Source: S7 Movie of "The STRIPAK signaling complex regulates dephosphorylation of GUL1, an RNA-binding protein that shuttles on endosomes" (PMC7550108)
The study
The authors work with the filamentous fungus Sordaria macrospora. They compare protein phosphorylation in wild type and in mutants of the STRIPAK phosphatase and kinase signalling complex, then study one protein, GUL1 (homologue of the yeast mRNA-binding protein Ssd1), using deletion and phosphorylation-site mutants and live fluorescence imaging.

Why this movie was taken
It is part of the work on where GUL1 is in living hyphae. One panel shows a merge of two channels in a hypha: GUL1 fused to DsRed (red) and GFP-Rab5 (green), an established marker of early endosomes. For such co-localization tests, two strains were grown together so that hyphal fusion put both labels in one hypha, and both signals were recorded simultaneously with dual-view optics. No drug treatment is stated. 150 frames, 150 ms exposure, played at 6 frames/s; the printed clock (seconds) runs from 0 to 14.928, about 0.1 s per frame, which does not match the stated exposure. Scale bar 10 µm.

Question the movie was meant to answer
How are the red and green signals distributed in the hypha over time, and how do they relate to each other?

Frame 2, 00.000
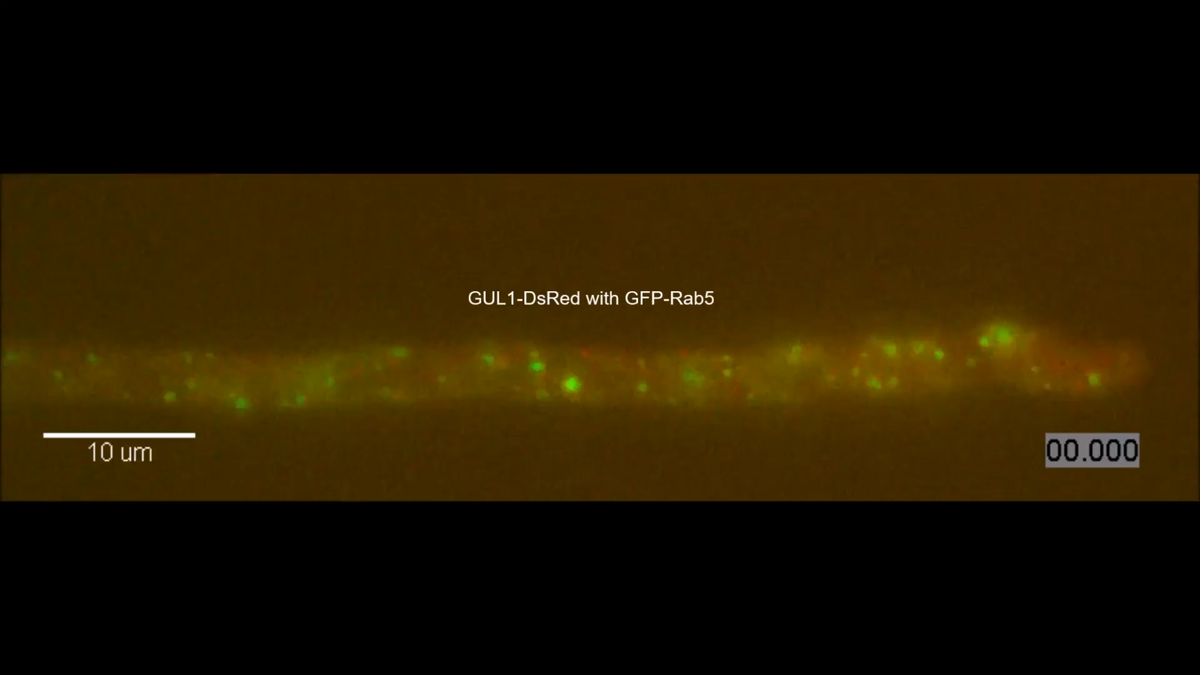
A living hypha of *Sordaria* is a continuous tube of cytoplasm that feeds a growing apex, so cargo must be moved over long distances. Rab5 is a GTPase on early endosomes, and in other filamentous fungi these organelles run both ways along microtubules, driven by kinesin-3 and dynein. In *Ustilago*, mRNAs and their binding proteins hitchhike on them. GUL1, the Ssd1 homologue, presumably binds mRNAs and influences their translation or localization. The movie therefore tests whether GUL1 particles share position, and above all movement, with Rab5 endosomes in a hypha that received both labels by fusion.

At the start, GFP-Rab5 marks many separate endosomes of varied brightness along the whole hypha, many near its edges, with a cluster at a bulge about 9 µm behind the rounded end, probably the tip. The bulge could be a young branch, but one frame cannot tell. GUL1-DsRed is weaker, a cytoplasmic haze with faint patches, clearest in the apical few micrometres. Most bright endosomes there carry no obvious matching GUL1 focus, while a few small spots seem to contain both signals. In a hypha only about 4 µm wide, overlap could be chance or out-of-focus light, so joint movement would be the stronger evidence.

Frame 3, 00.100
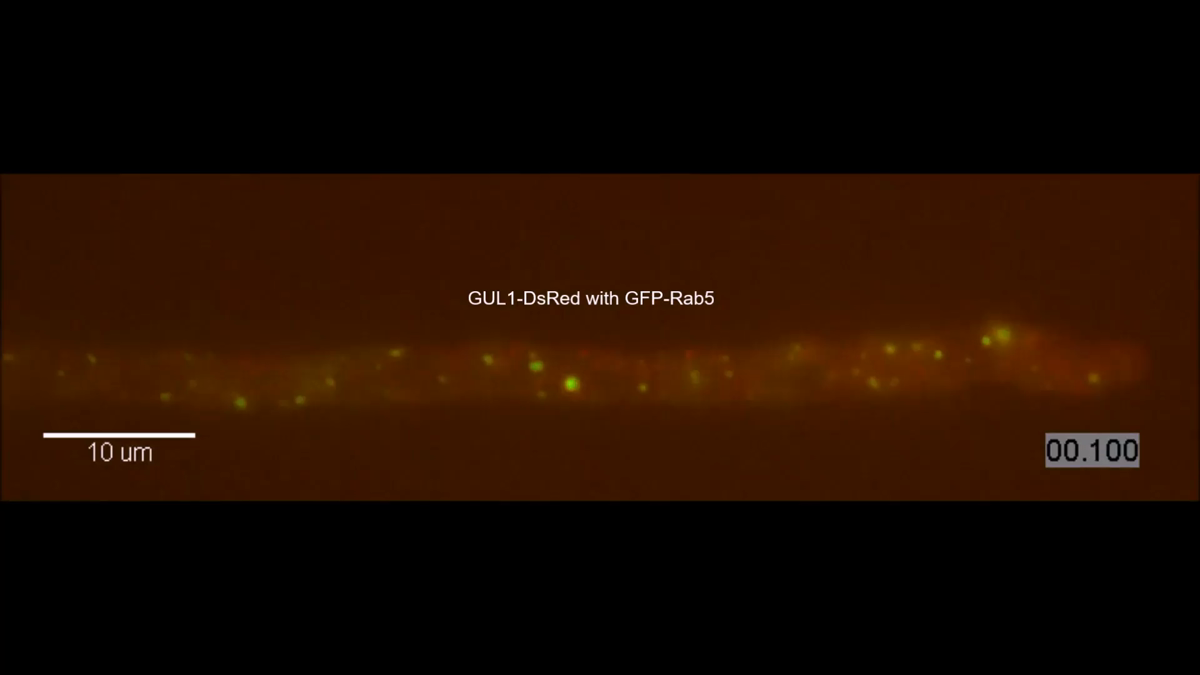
Over this 0.1 s step most early endosomes hold their positions. The brightest Rab5 endosome mid-hypha, the pairs behind the bulge, the cluster at the bulge and the single endosome near the apex all stay put. This says little about whether they are tethered: early endosomes in other filamentous fungi run at roughly 2-3 µm/s, so even a motor-driven one would move only 0.2-0.3 µm here, close to the limit of detection. Several faint Rab5 spots toward the rear are no longer distinct, but they may have dimmed or left focus rather than moved away.

The endosomes now seem to carry more GUL1 signal relative to Rab5, but the balance shifted equally in the empty medium outside the hypha, so it is an imaging change, not GUL1 recruitment. GUL1 itself remains mostly a diffuse cytoplasmic haze, as expected if much of it is soluble or in particles too small to resolve. Apparent overlap in the merge is therefore weak evidence of association; sustained joint runs would be stronger.

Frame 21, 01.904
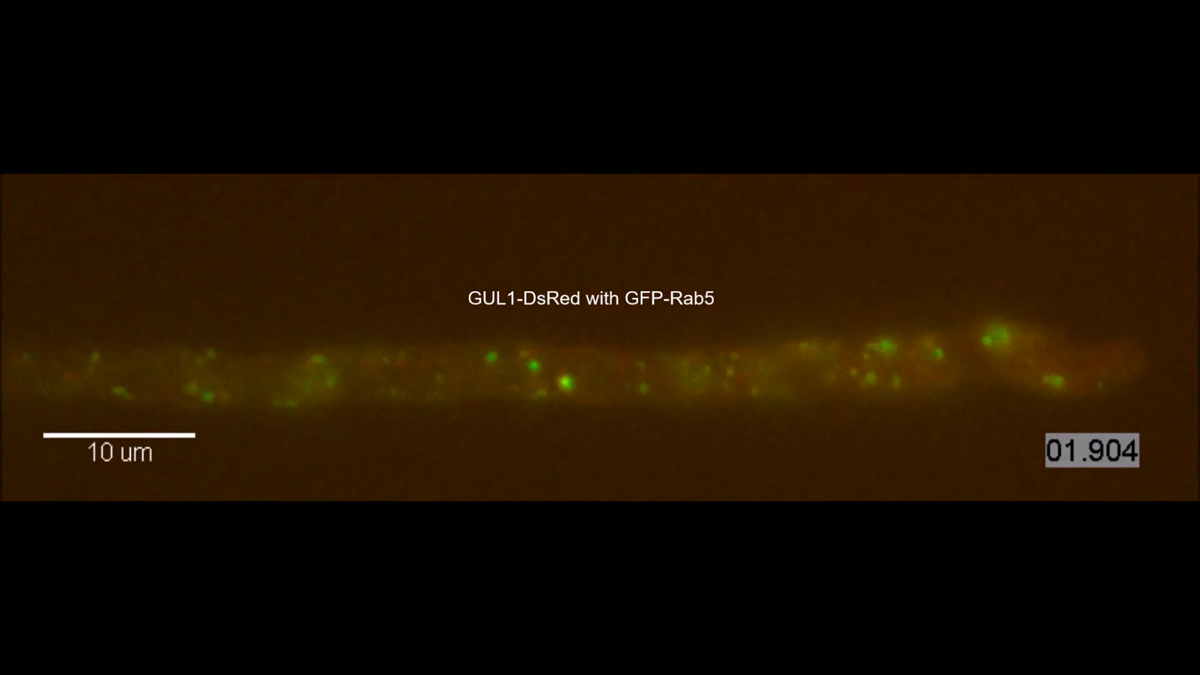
Both labels now show motor-like runs, and one GUL1 focus meets an endosome. Between mid-hypha and the bulge, along the edge that carries the bulge, a discrete GUL1 focus runs about 3.4 µm toward the tip at roughly 1.7 µm/s. At about 1.1 s it reaches a parked Rab5 endosome; the two then advance together by about 0.7 µm, staying within about 0.3 µm of each other. That fits a GUL1 particle and an endosome sharing a track or a motor, although the shared path is still short.

The Rab5 endosome near the apex, still over the earlier 0.1 s step, runs about 2.4 µm away from the tip, speeding up from roughly 0.5 to 2 µm/s until it meets a faint spot that held its place; contact or fusion cannot be told apart. Toward the rear, one endosome runs about 6 µm rearward near 3.4 µm/s and others move 2-3 µm. Most neighbours, including the bulge cluster and the brightest mid-hypha endosome, shift little, so bulk flow is unlikely. If microtubule plus ends face the apex, dynein is the likely rearward motor.

Most GUL1 remains haze, and no distinct focus travels with the apical runner. The brightest mid-hypha endosome carries more GUL1 than its neighbours, but it is almost still.

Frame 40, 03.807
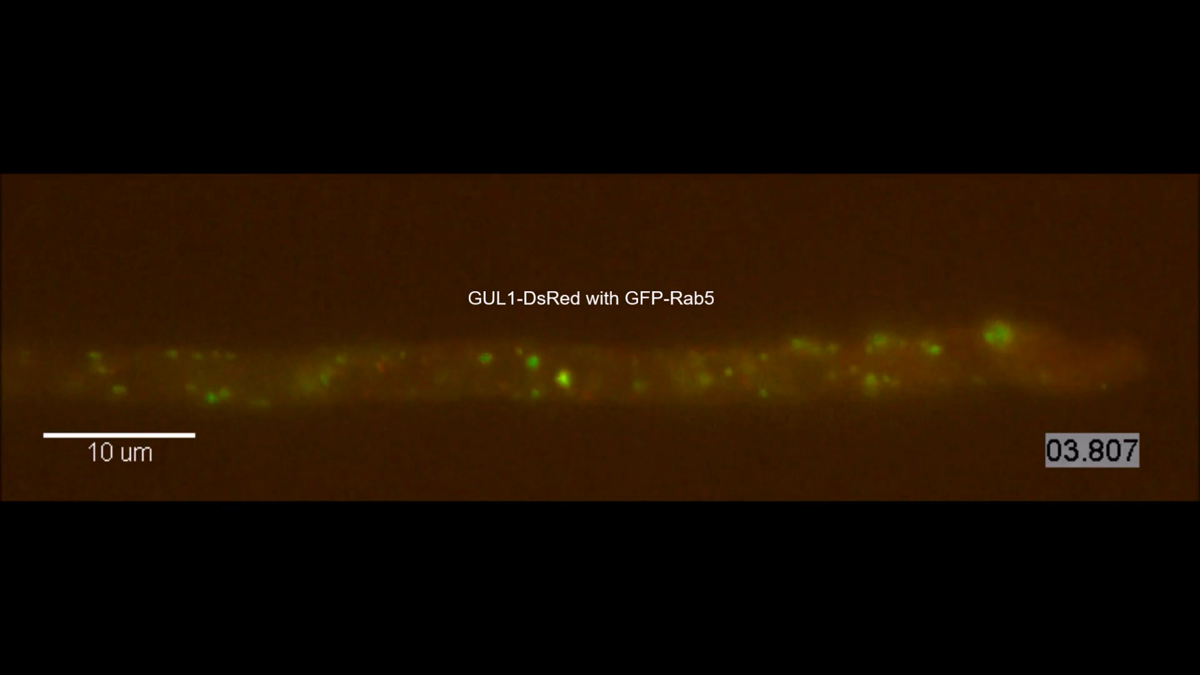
The endosome that GUL1 had joined now makes a full tipward run, while other GUL1 particles travel without it. This Rab5 endosome leaves the meeting point and covers about 4 µm in 1.9 s, near 2.1 µm/s, probably on kinesin-3. A weak GUL1 signal lies within about 0.5 µm of it for much of the way, whereas a stronger GUL1 signal remains in that region, off the endosome. The partnership is therefore partial: some GUL1 probably stays with the endosome and some parts from it. Behind mid-hypha, a GUL1 focus runs nearly 6 µm away from the tip at about 3 µm/s with no visible Rab5 partner, so GUL1 can move at motor speed without a Rab5 endosome bright enough to see.

The apical Rab5 endosome keeps travelling away from the tip, about 5 µm in 1.9 s or near 2.7 µm/s, without an obvious pause; dynein remains the likely motor. A small spot stays behind where the faint one was, which favours passing or brief contact over lasting fusion. The runner fades, probably sinking out of focus. The bulge cluster and the brightest mid-hypha endosome barely move, so this is selective transport, not flow. The apical GUL1 haze persists after the runner leaves, so most GUL1 there is not carried by it.

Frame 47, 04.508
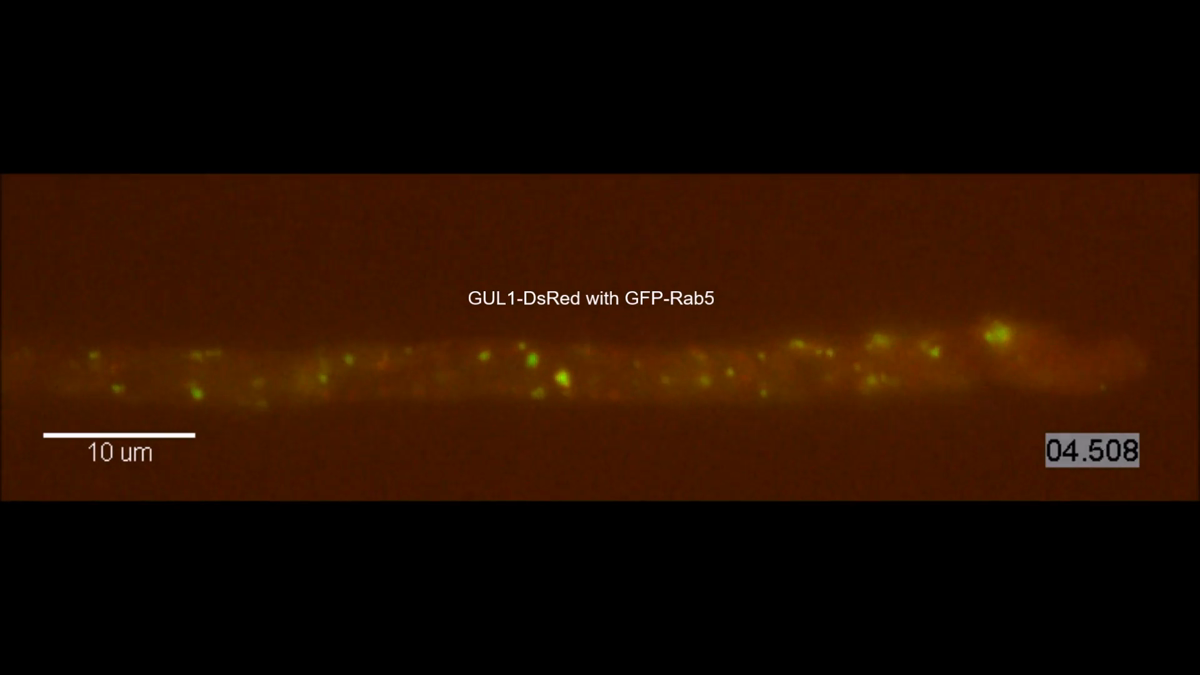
A GUL1 particle now runs toward the tip with no clear Rab5 endosome beneath it, while several endosomes start their own runs. Just ahead of the brightest mid-hypha endosome, a discrete GUL1 focus advances along the opposite edge from the bulge by about 1.6 µm in 0.7 s, near 2.3 µm/s. That is motor speed. Either its carrier holds too little Rab5 to see, or GUL1 particles can ride something other than these endosomes.

Between mid-hypha and the bulge, a Rab5 endosome leaves a resting position at about 4 s and gains roughly 2 µm toward the tip; another toward the rear also advances about 2 µm. Kinesin-3 is the likely motor for both. One rear endosome instead shifts about 1 µm away from the tip. Opposite movements among still neighbours fit separate motor engagement better than flow. The bulge cluster keeps its shape, a compact endosome beside a larger group, and the small apical spot holds its place. The apical runner can no longer be followed with confidence.

Behind mid-hypha, another GUL1 focus stays put without a clear Rab5 partner, so both parked and moving GUL1 can lie off bright endosomes. The apical haze remains.

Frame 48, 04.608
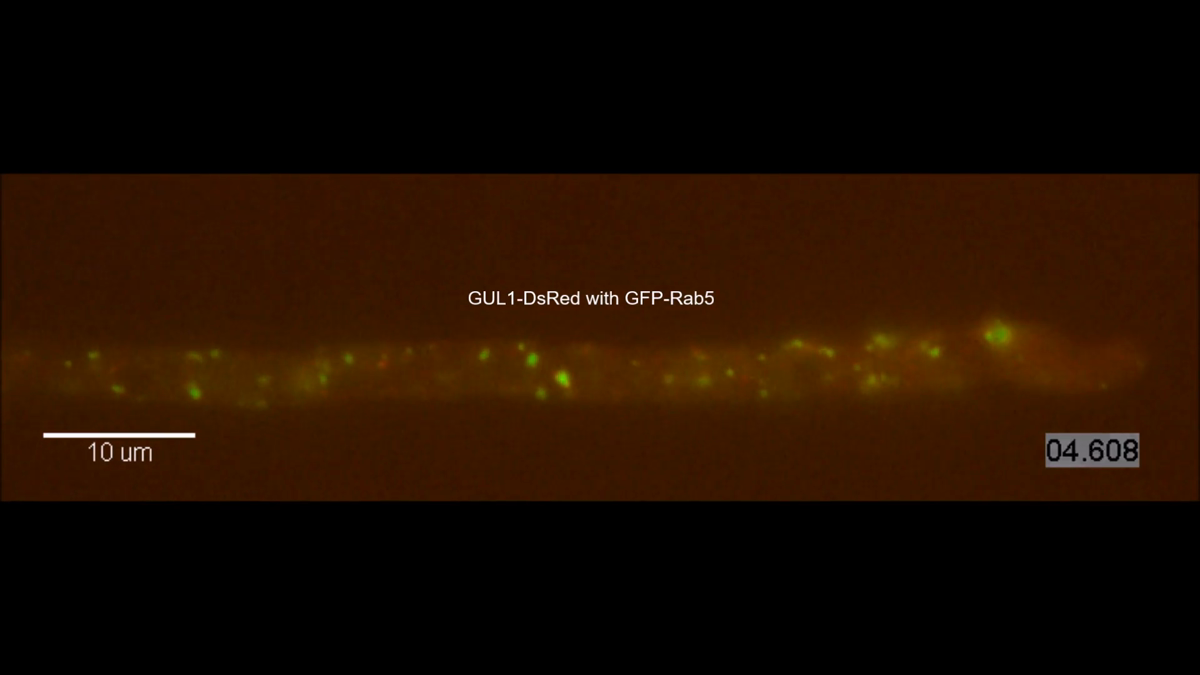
Over this 0.1 s step the endosome population barely changes, so the parked group stays parked. The bulge cluster keeps its compact endosome against the larger group, and the brightest mid-hypha endosome and the small apical spot hold within about 0.1 µm. Such a short hold fits tethering or idle motors, but cannot separate them from a brief pause between runs.

Toward the rear, a short chain of Rab5 signal now reads as two separate endosomes, and a faint endosome appears nearby. Real movement is possible, since a run at 2-3 µm/s would cover 0.2-0.3 µm here, but a change in focus or brightness would look the same, so I would not call it endosome fission or a new run.

GUL1 remains an apical haze with a few faint specks. The endosomes look poorer in GUL1, but the empty medium shifts the same way, so this is not GUL1 release. No joint run is visible.

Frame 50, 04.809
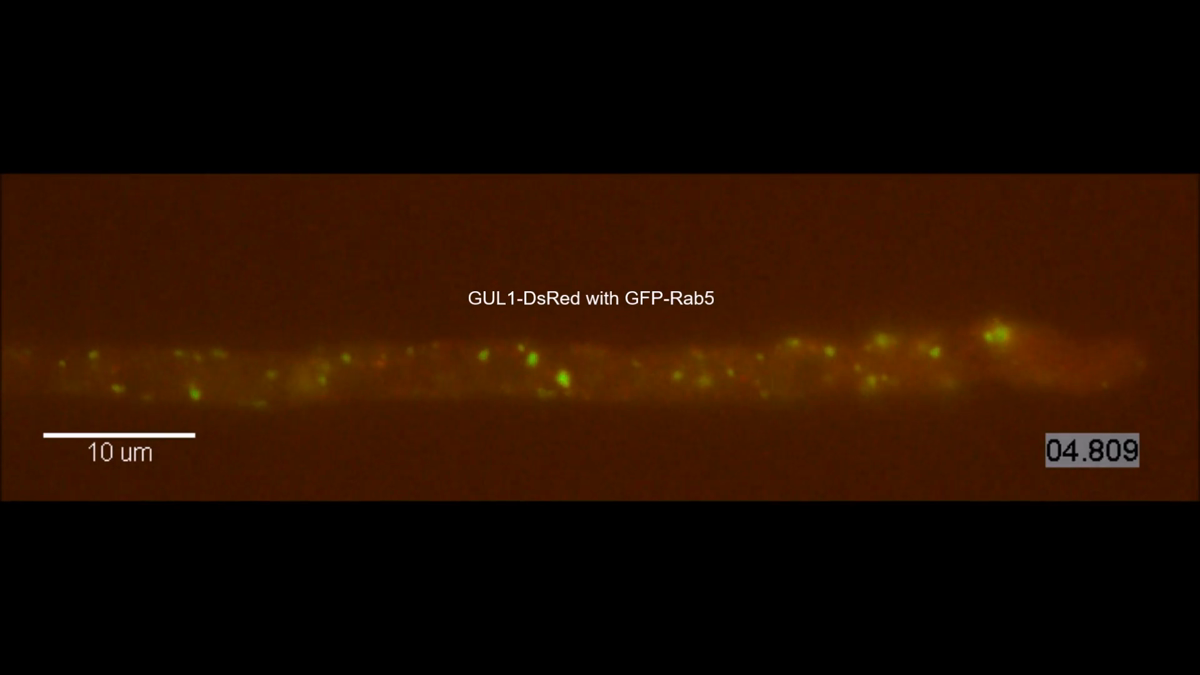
Early endosomes move in both directions at motor-like speed while most of their neighbours stay parked. Between mid-hypha and the bulge, the Rab5 endosome already running gains about another 0.5 µm toward the tip in 0.2 s, and the one toward the rear gains about as much. Both keep their earlier direction at roughly 2-3 µm/s, so diffusion is no longer a good explanation. Kinesin-3 is the likely driver if microtubule plus ends face the apex.

Farther back, a short stretch of Rab5 signal resolves into two spots as one draws roughly 0.8 µm away from the tip, probably by dynein. This could be two crowded endosomes separating or a fission, and the images cannot decide. The bulge cluster and the brightest mid-hypha endosome stay in place, which argues against bulk flow.

The GUL1 focus ahead of the brightest endosome also keeps going toward the tip, by about 0.5 µm, still without a clear Rab5 partner. So GUL1 and endosomes use similar speeds and directions here but travel as separate spots. No distinct GUL1 focus follows the two Rab5 runners, and the apical haze is unchanged. The greater GUL1 signal relative to Rab5 also appears in the empty medium, so it is not recruitment.

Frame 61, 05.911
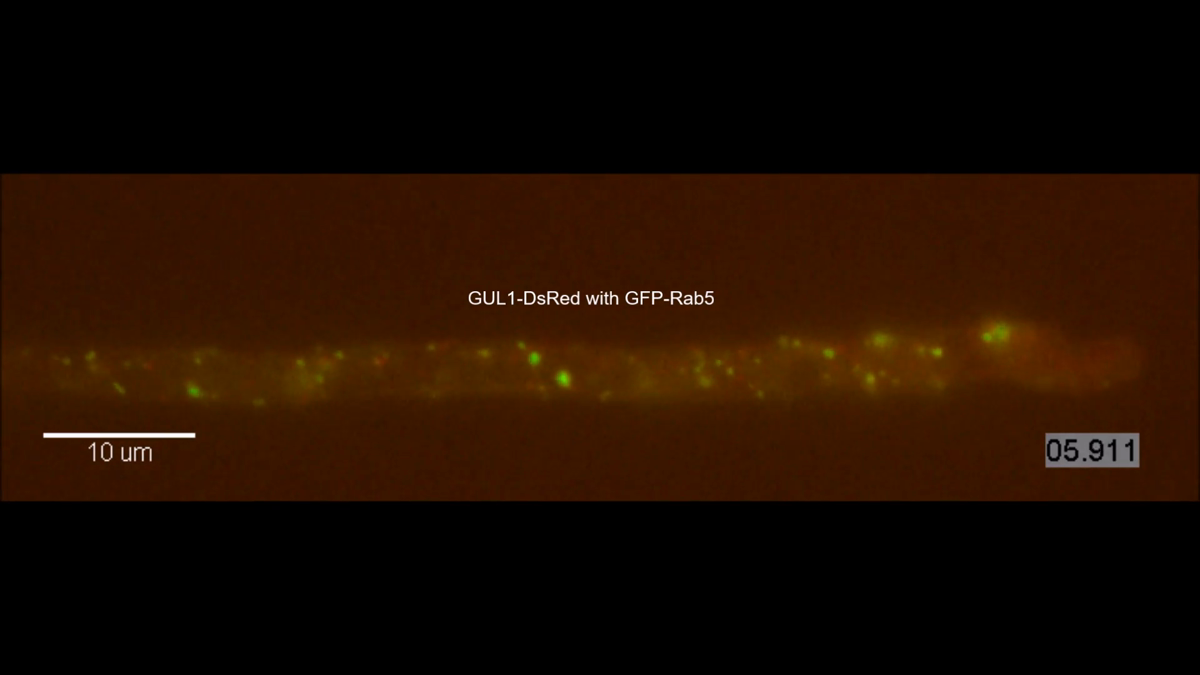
GUL1 particles now run both ways through the hypha, mostly apart from bright endosomes. From the parked GUL1 focus behind mid-hypha, one particle sets off about 4 µm away from the tip at over 3 µm/s, while another heads toward the tip. The GUL1 focus ahead of the brightest endosome ends its run by about 5.5 s and dims. Nearer the bulge, a third tipward focus has a faint Rab5 signal with it for about 1.5 µm, so pairing may vary between particles.

The tipward Rab5 runner between mid-hypha and the bulge covers about 2.7 µm. It reaches a parked endosome at about 5.3 s and emerges beyond it, which favours passing over capture. A fainter endosome beside the brightest one leaves it and runs some 2.4 µm toward the tip, starting slowly and then exceeding 2 µm/s, probably on kinesin-3. Just behind the two brightest endosomes, another moves about 0.8 µm away from the tip and then returns close to its starting place. Early endosomes in other fungi reverse this way when dynein and kinesin-3 alternate, although replacement by a neighbour cannot be excluded. The brightest endosome, the bulge cluster and the small apical spot stay put, and the apical GUL1 haze persists.

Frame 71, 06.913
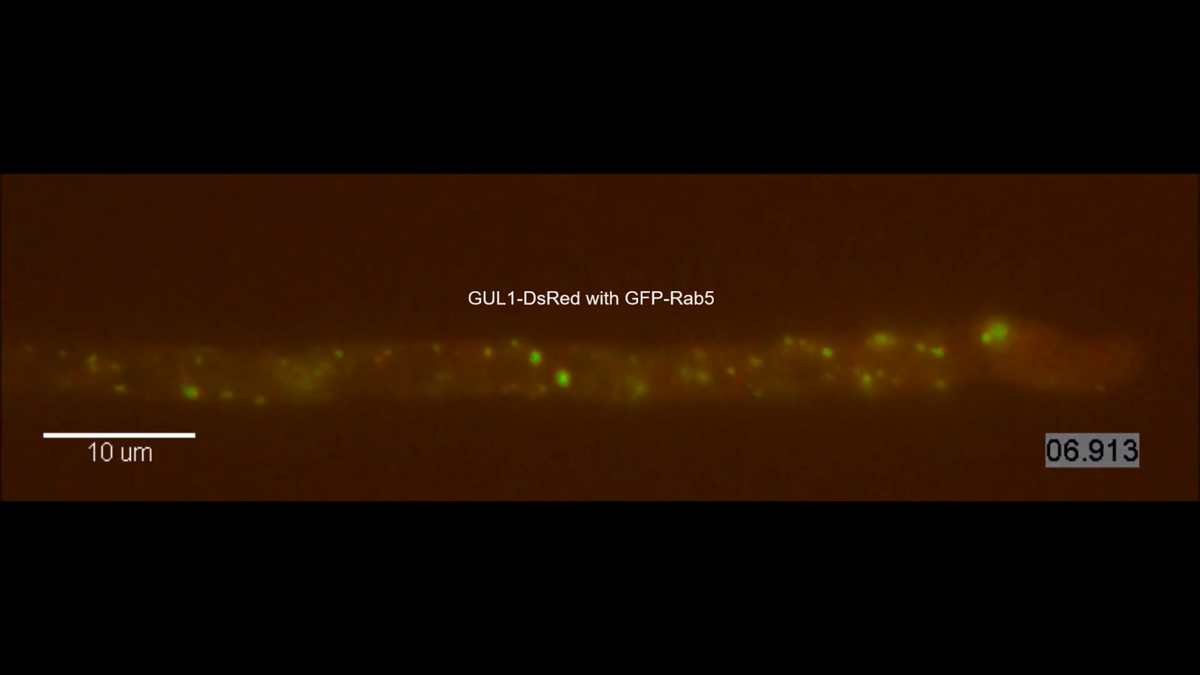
Runs already under way continue among parked neighbours, and a GUL1 particle is among the fastest. Toward the rear, the GUL1 focus that left its parked partner covers about another 3 µm away from the tip in 1 s, with no steady Rab5 spot of its own. The tipward Rab5 runner between mid-hypha and the bulge gains about 2.5 µm and ends beside a parked endosome. The one that left the brightest endosome gains about 2.2 µm and stops by about 6.8 s. Kinesin-3 probably drives both tipward runs, and dynein the GUL1 run.

Most other endosomes stay put. The bulge cluster keeps its compact endosome beside the larger group, and the two brightest mid-hypha endosomes and the pair just behind the bulge shift little, extending a hold of several seconds that favours tethering over a brief pause. The endosome thought to have reversed creeps about 0.4 µm away from the tip, slow enough for diffusion. Toward the rear, a Rab5 spot becomes distinct within the last 0.2 s between two stationary edge endosomes; coming from either would be too fast for a motor, so it probably entered focus.

The apical GUL1 haze persists. A brief rise relative to Rab5 also appears in the medium, so it is not recruitment.

